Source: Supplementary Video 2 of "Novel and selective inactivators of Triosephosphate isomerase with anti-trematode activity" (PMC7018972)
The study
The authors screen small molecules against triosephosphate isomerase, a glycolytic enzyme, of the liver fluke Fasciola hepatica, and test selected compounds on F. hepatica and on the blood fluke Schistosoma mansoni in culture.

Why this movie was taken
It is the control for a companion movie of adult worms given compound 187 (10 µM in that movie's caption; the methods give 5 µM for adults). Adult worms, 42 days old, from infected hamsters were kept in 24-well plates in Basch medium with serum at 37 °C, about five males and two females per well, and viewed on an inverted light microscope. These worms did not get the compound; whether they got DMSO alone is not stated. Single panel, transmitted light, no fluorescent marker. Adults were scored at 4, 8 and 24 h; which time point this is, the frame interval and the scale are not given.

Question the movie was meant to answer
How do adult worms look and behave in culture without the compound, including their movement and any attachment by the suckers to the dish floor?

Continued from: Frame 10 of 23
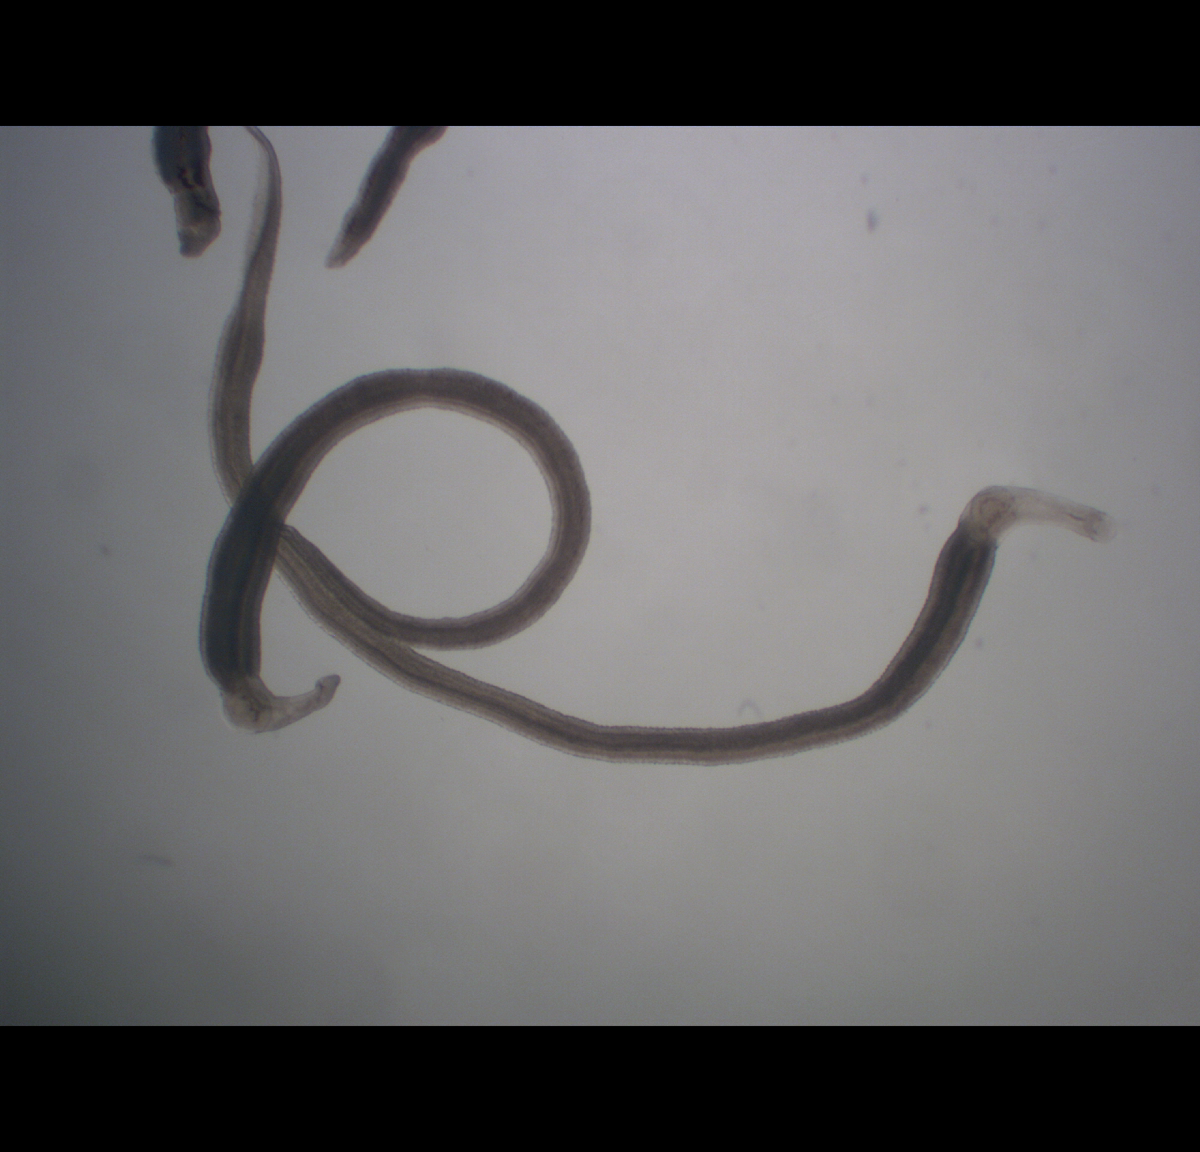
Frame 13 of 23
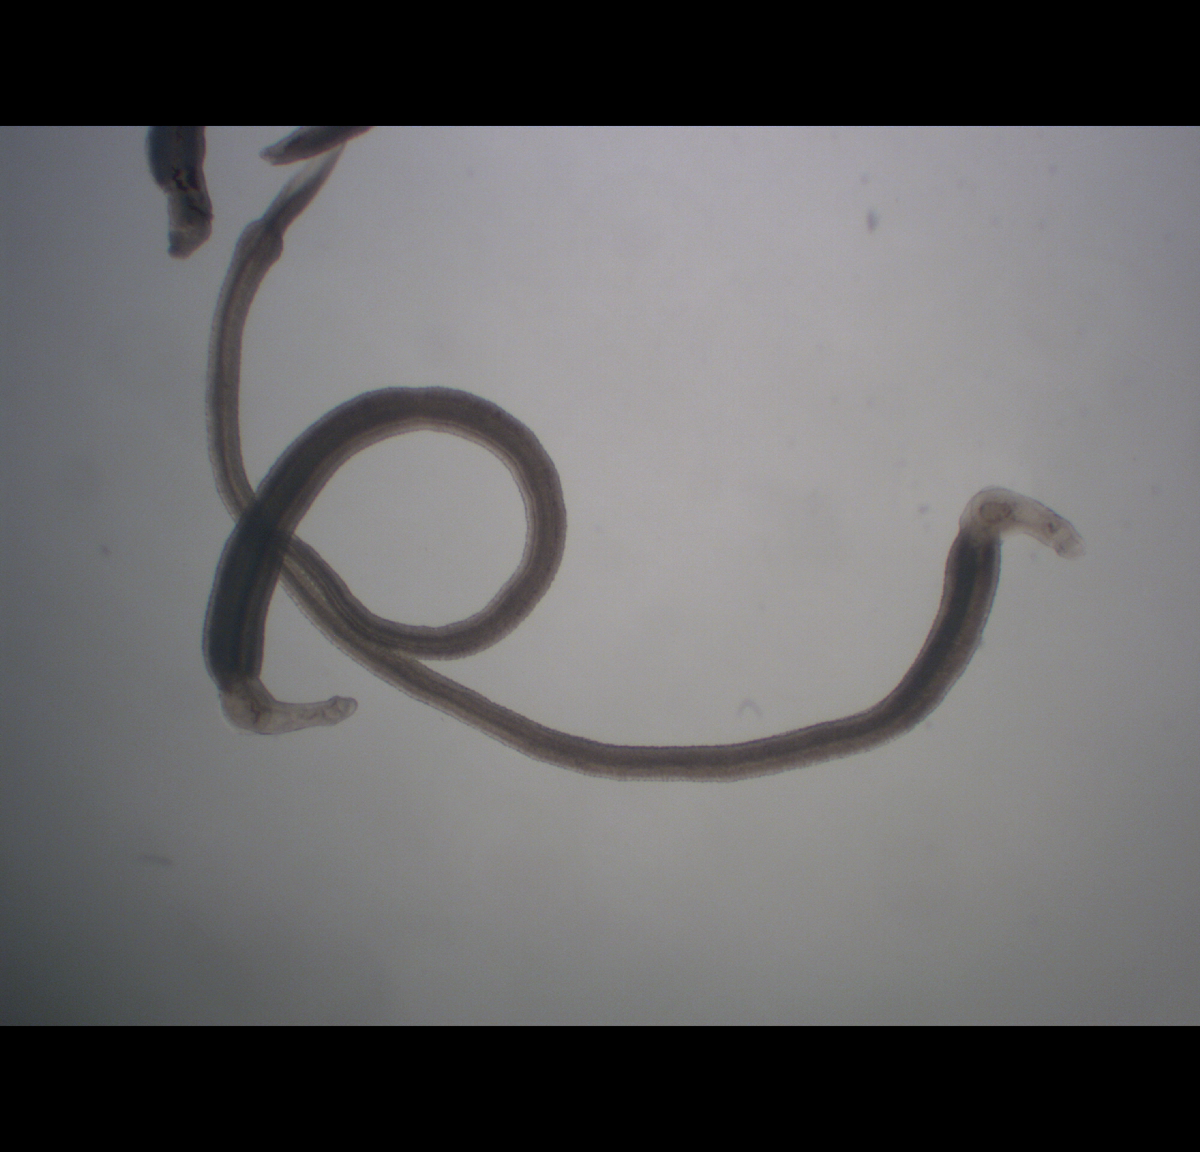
The second worm bends and twists its extended tail. The tip first swings back into view and toward the neighbouring worm, then the tail reaches out again past it. The hindbody stays within a few percent of the same length wherever its tip can be seen, so bending explains the tip's return better than a large shortening. An abrupt step separates thick body from slender tail. The body's dark and pale edges cross there, and the tail beyond it shows a thin, see-through flap, so the step is probably a twist where the rolled male body turns or opens rather than another contraction wave. It does not clearly come closer to the tip. The neighbour pulls its end back and swings it aside. It begins withdrawing before the tail touches it, so it is probably moving itself, though the later contact could push it.

The second worm's forebody shortens and bends about its base, while the arc-shaped worm's partly uncurls and redirects its oral sucker. Neither oral sucker stays put, but both bases do, again as expected of ventral-sucker anchorage. The arc-shaped worm's loop narrows further, and its hindbody briefly slides over the second worm before separating, so its bending muscle is still active.

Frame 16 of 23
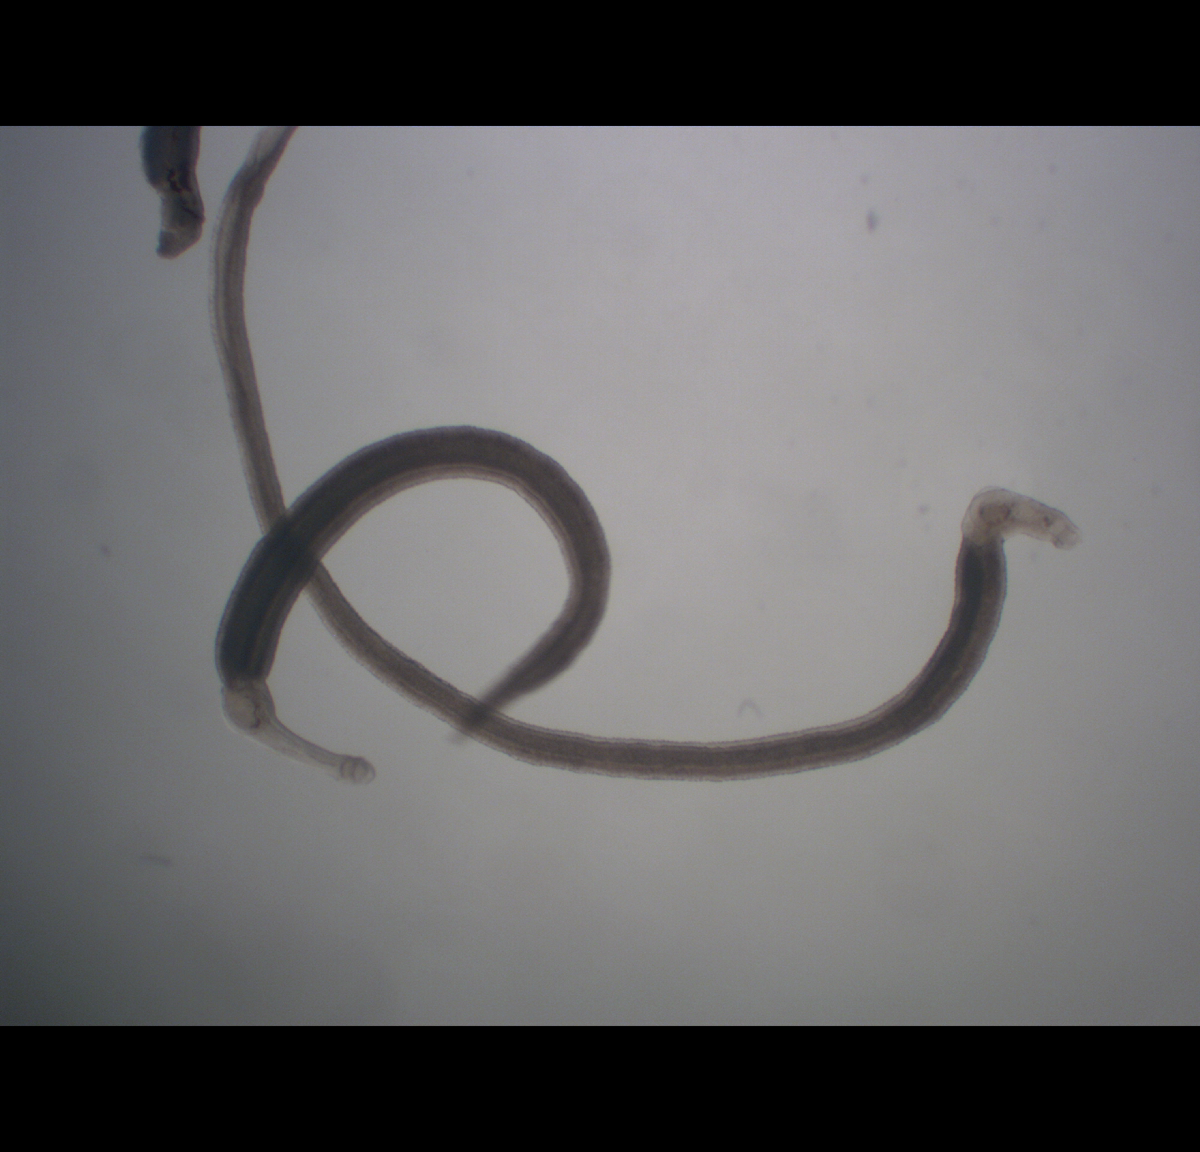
The arc-shaped worm breaks its long-held coil. The loop first draws in slightly, then late in the interval its tail comes free from the crossing and swings outward, bringing the tip into view across the second worm. The visible hindbody now follows a path at least a fifth shorter, so the longitudinal muscles probably relaxed their bias toward the inner side of the curve while shortening the body enough to pull the tail free. The blurred tip may be lifted off the floor or moving fast, and tilt would exaggerate the shortening. Its forebody meanwhile thins, lengthens and swings outward about a steady base, another search with the oral sucker free.

The second worm keeps its forebody bent and both its oral sucker and base almost in place, again compatible with two-point attachment or a pause. Its tail remains active, straightening and sliding farther out of view. The step in thickness moves out with it, but the tip is hidden, so whether the step travels along the body or is simply carried by it cannot be told. The edges still cross at the step and a thin flap lies beyond it, which keeps a twist more likely than a contraction wave. The neighbour withdraws completely from view.

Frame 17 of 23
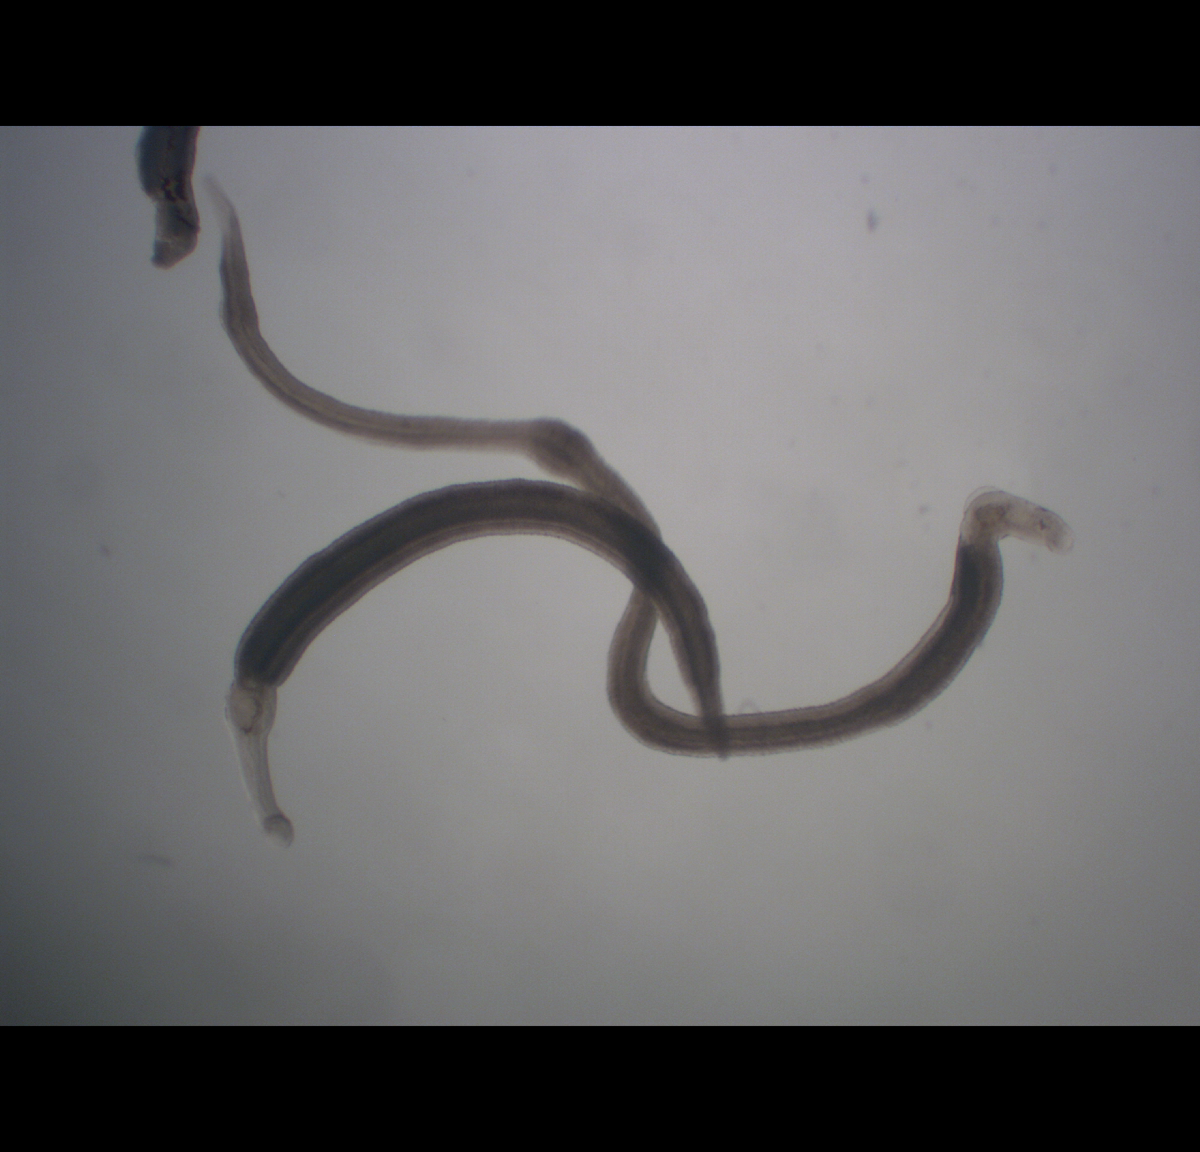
The arc-shaped worm continues to uncoil and to shorten. Its hindbody opens from a loop into a shallow arc, the tail sweeps outward, and the body ends about a third shorter than when its tip was last seen inside the coil. This is contraction rather than simple relaxation: longitudinal muscle has probably shortened along the whole hindbody, more strongly on the outer side than before. Its forebody swings through part of a turn about a nearly fixed base and carries the oral sucker to a new position, so that sucker is still free while the base remains the likely anchor.

The second worm folds its mid-hindbody into a tight bend and draws the tail tip back into view, probably by one-sided longitudinal shortening, since the hindbody as a whole is only slightly shorter. A thick knot at a second kink, with slender tail beyond it, could begin a contraction wave, but a twist of the flattened body would look similar. Contact with the uncoiling worm may have helped displace it. Despite this movement, its oral sucker and base barely shift, which favours attachment at the front over a general pause, although suction remains unseen.

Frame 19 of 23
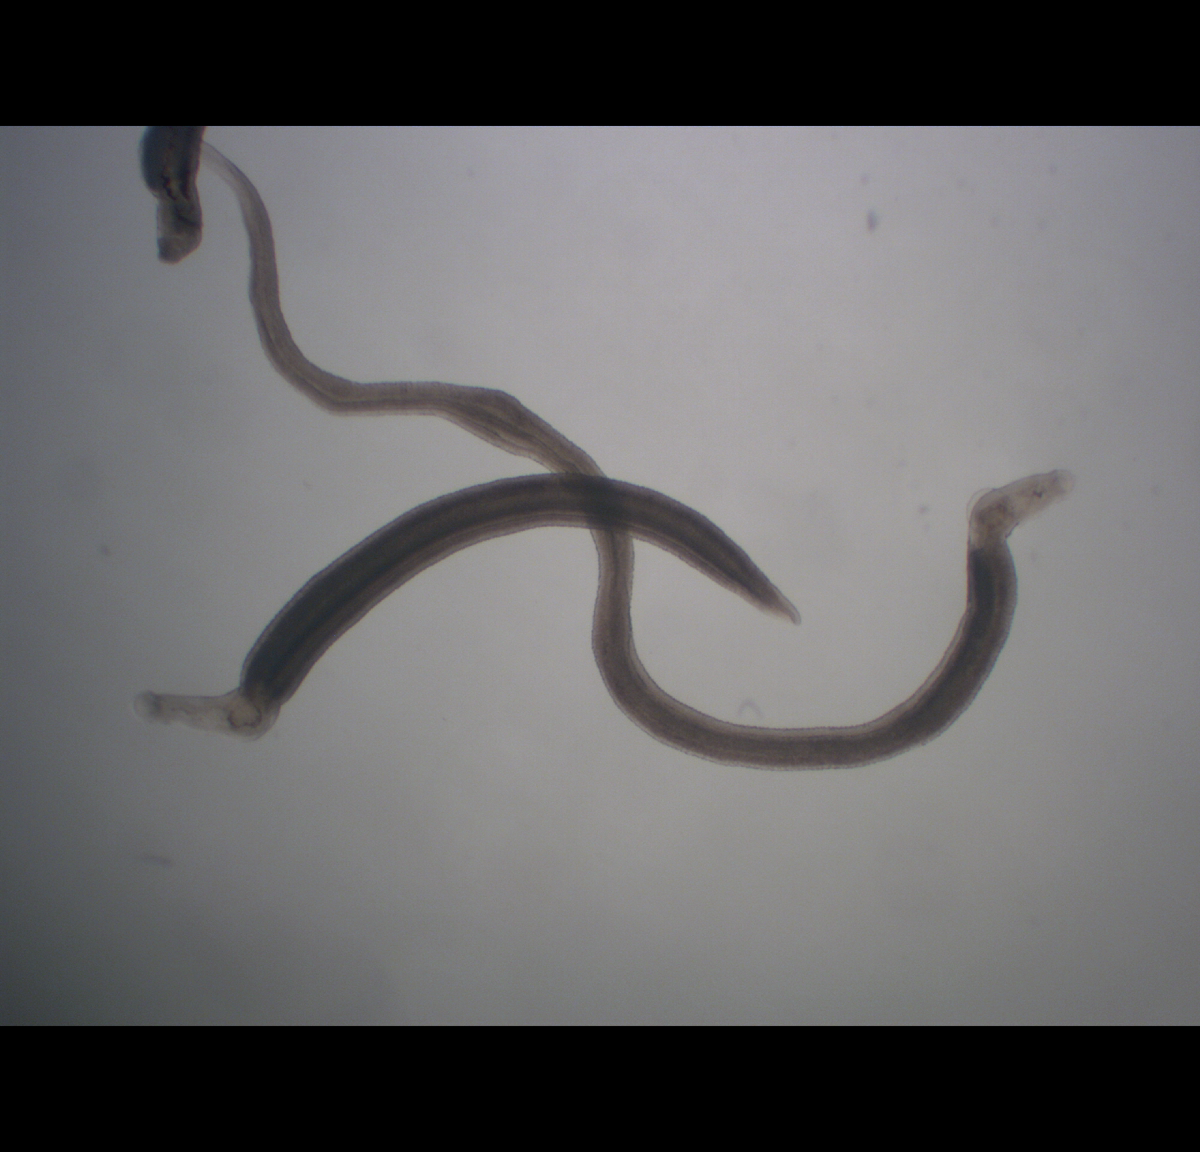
The second worm ends its head-still phase. Its oral sucker stays put at first, then late in the interval the forebody swings up about a steady base, so any oral grip was temporary, while the base remains the likely ventral-sucker anchor. Its tight mid-hindbody fold opens into a wide U, probably as the longitudinal muscle on the inner side relaxes, and the freed length extends the tail across the third worm's end before the tail sweeps back. The third worm barely moves despite this contact. The knot spreads into a longer section with oblique stripes instead of travelling clearly tailward, so it was more likely a twist of the flattened body than a new contraction wave.

The arc-shaped worm keeps uncoiling, its tail swinging farther outward and slowing. Its forebody sweeps through roughly a right angle and shortens slightly, while a ring, probably the ventral sucker, marks the nearly fixed pivot. Both untreated worms therefore keep searching with a free oral sucker, without net travel.

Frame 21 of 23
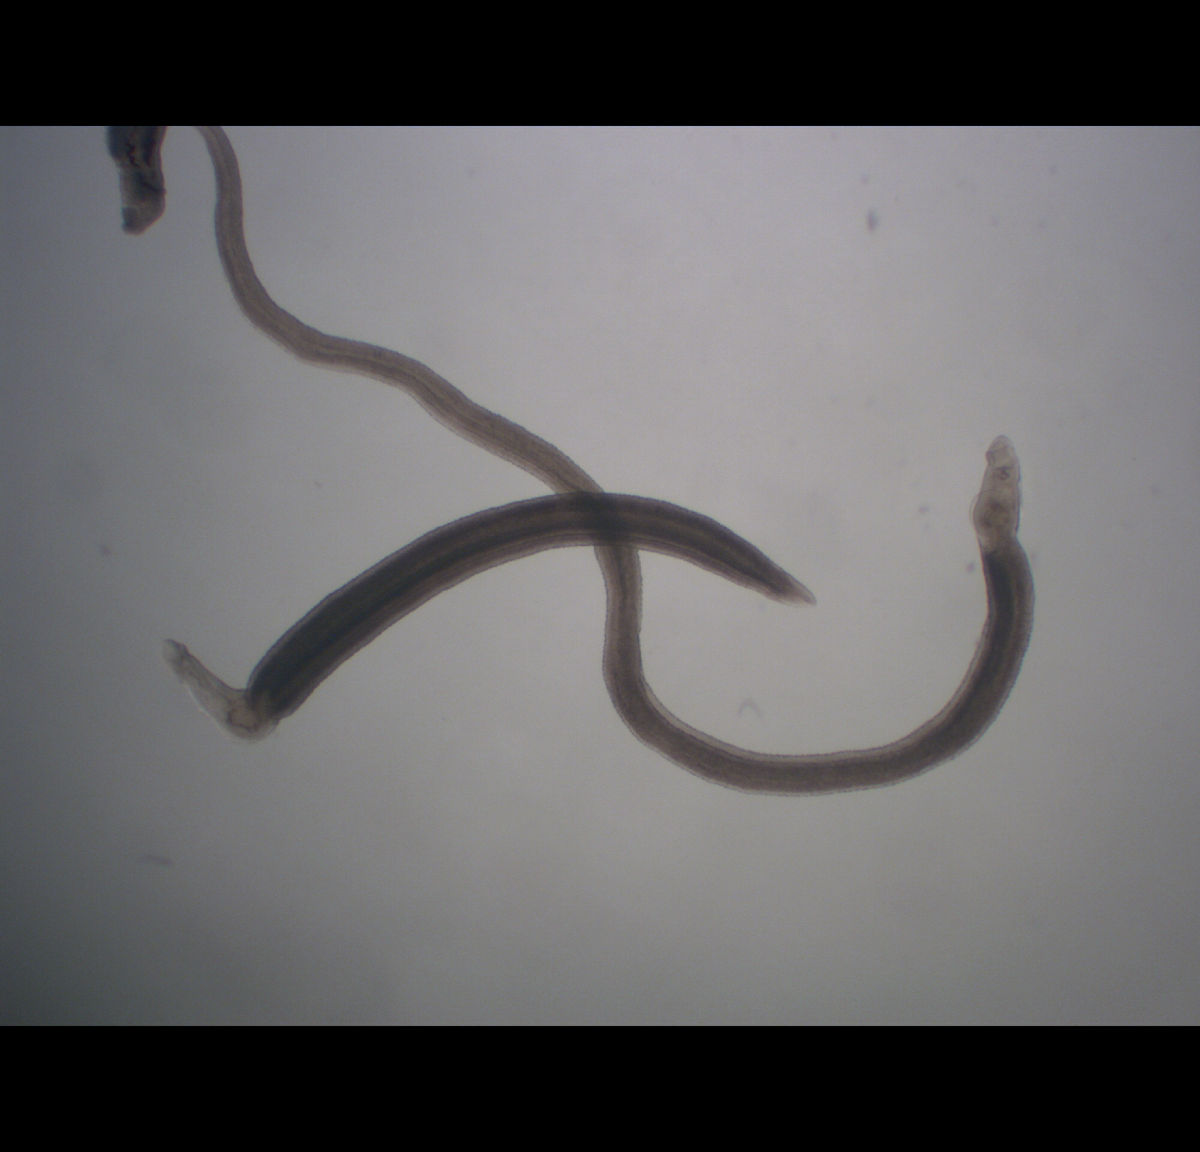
The second worm pays out its tail again. The hindbody knot moves farther from the crossing as it fades, leaving nearly even thickness with the oblique stripes gone. Unwinding of the twist, helped by slight lengthening as circular muscle squeezes, would explain this, although a spreading contraction bulge is not excluded. The tail straightens and its tip slides out of view, while the U near the front bows slightly deeper. The third worm's end shifts aside and partly withdraws after the tail has crossed it, probably through its own muscle, though a push is possible.

Both worms keep searching. The second worm's forebody swings into line with its hindbody and the arc-shaped worm's folds back more sharply, moving both oral suckers while the bases shift little. At the second worm's base a thin flared rim spreads past the edge of the body, as a ventral sucker flattened on the floor would look, so anchorage there is likely but suction remains unproven. The arc-shaped worm's hindbody flattens only a little more, with its tail tip still creeping outward. Its length hardly changes and stays shorter than at the start, so it is settling into a shortened, partly contracted arc rather than a relaxed one.

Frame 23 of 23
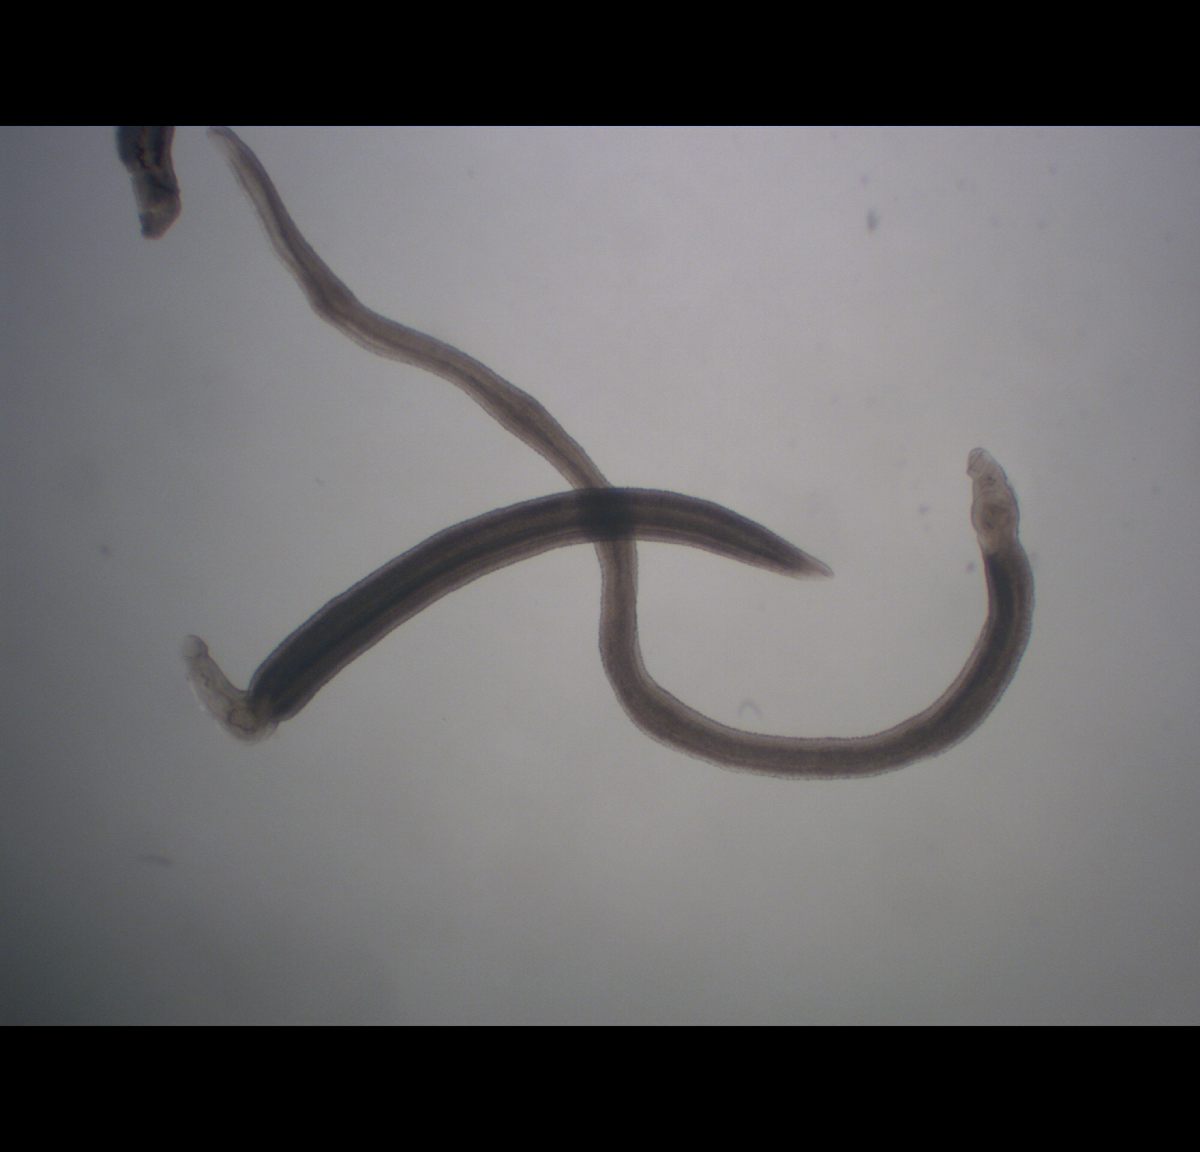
The second worm takes its tail back in, probably by longitudinal shortening. The tip returns to view as the last bend straightens, and the U near the front becomes slightly shallower. A mild swelling and a kink replace the nearly even thickness beyond the crossing, either uneven contraction or renewed twisting of the flattened body, with too little displacement to call another wave. The third worm's end shifts modestly toward the tail.

The arc-shaped worm's hindbody is still straightening slowly, its tail creeping outward. Both forebodies make only small bends, enough to move the oral suckers, while their bases stay put.

Through the last frame, these untreated worms keep intact outlines and muscle that bends, lengthens and shortens by region. Oral-sucker holds were brief, while the fixed bases make ventral-sucker attachment likely, though suction itself was never visible. This is the baseline for judging lost motility or grip in the treated worms.

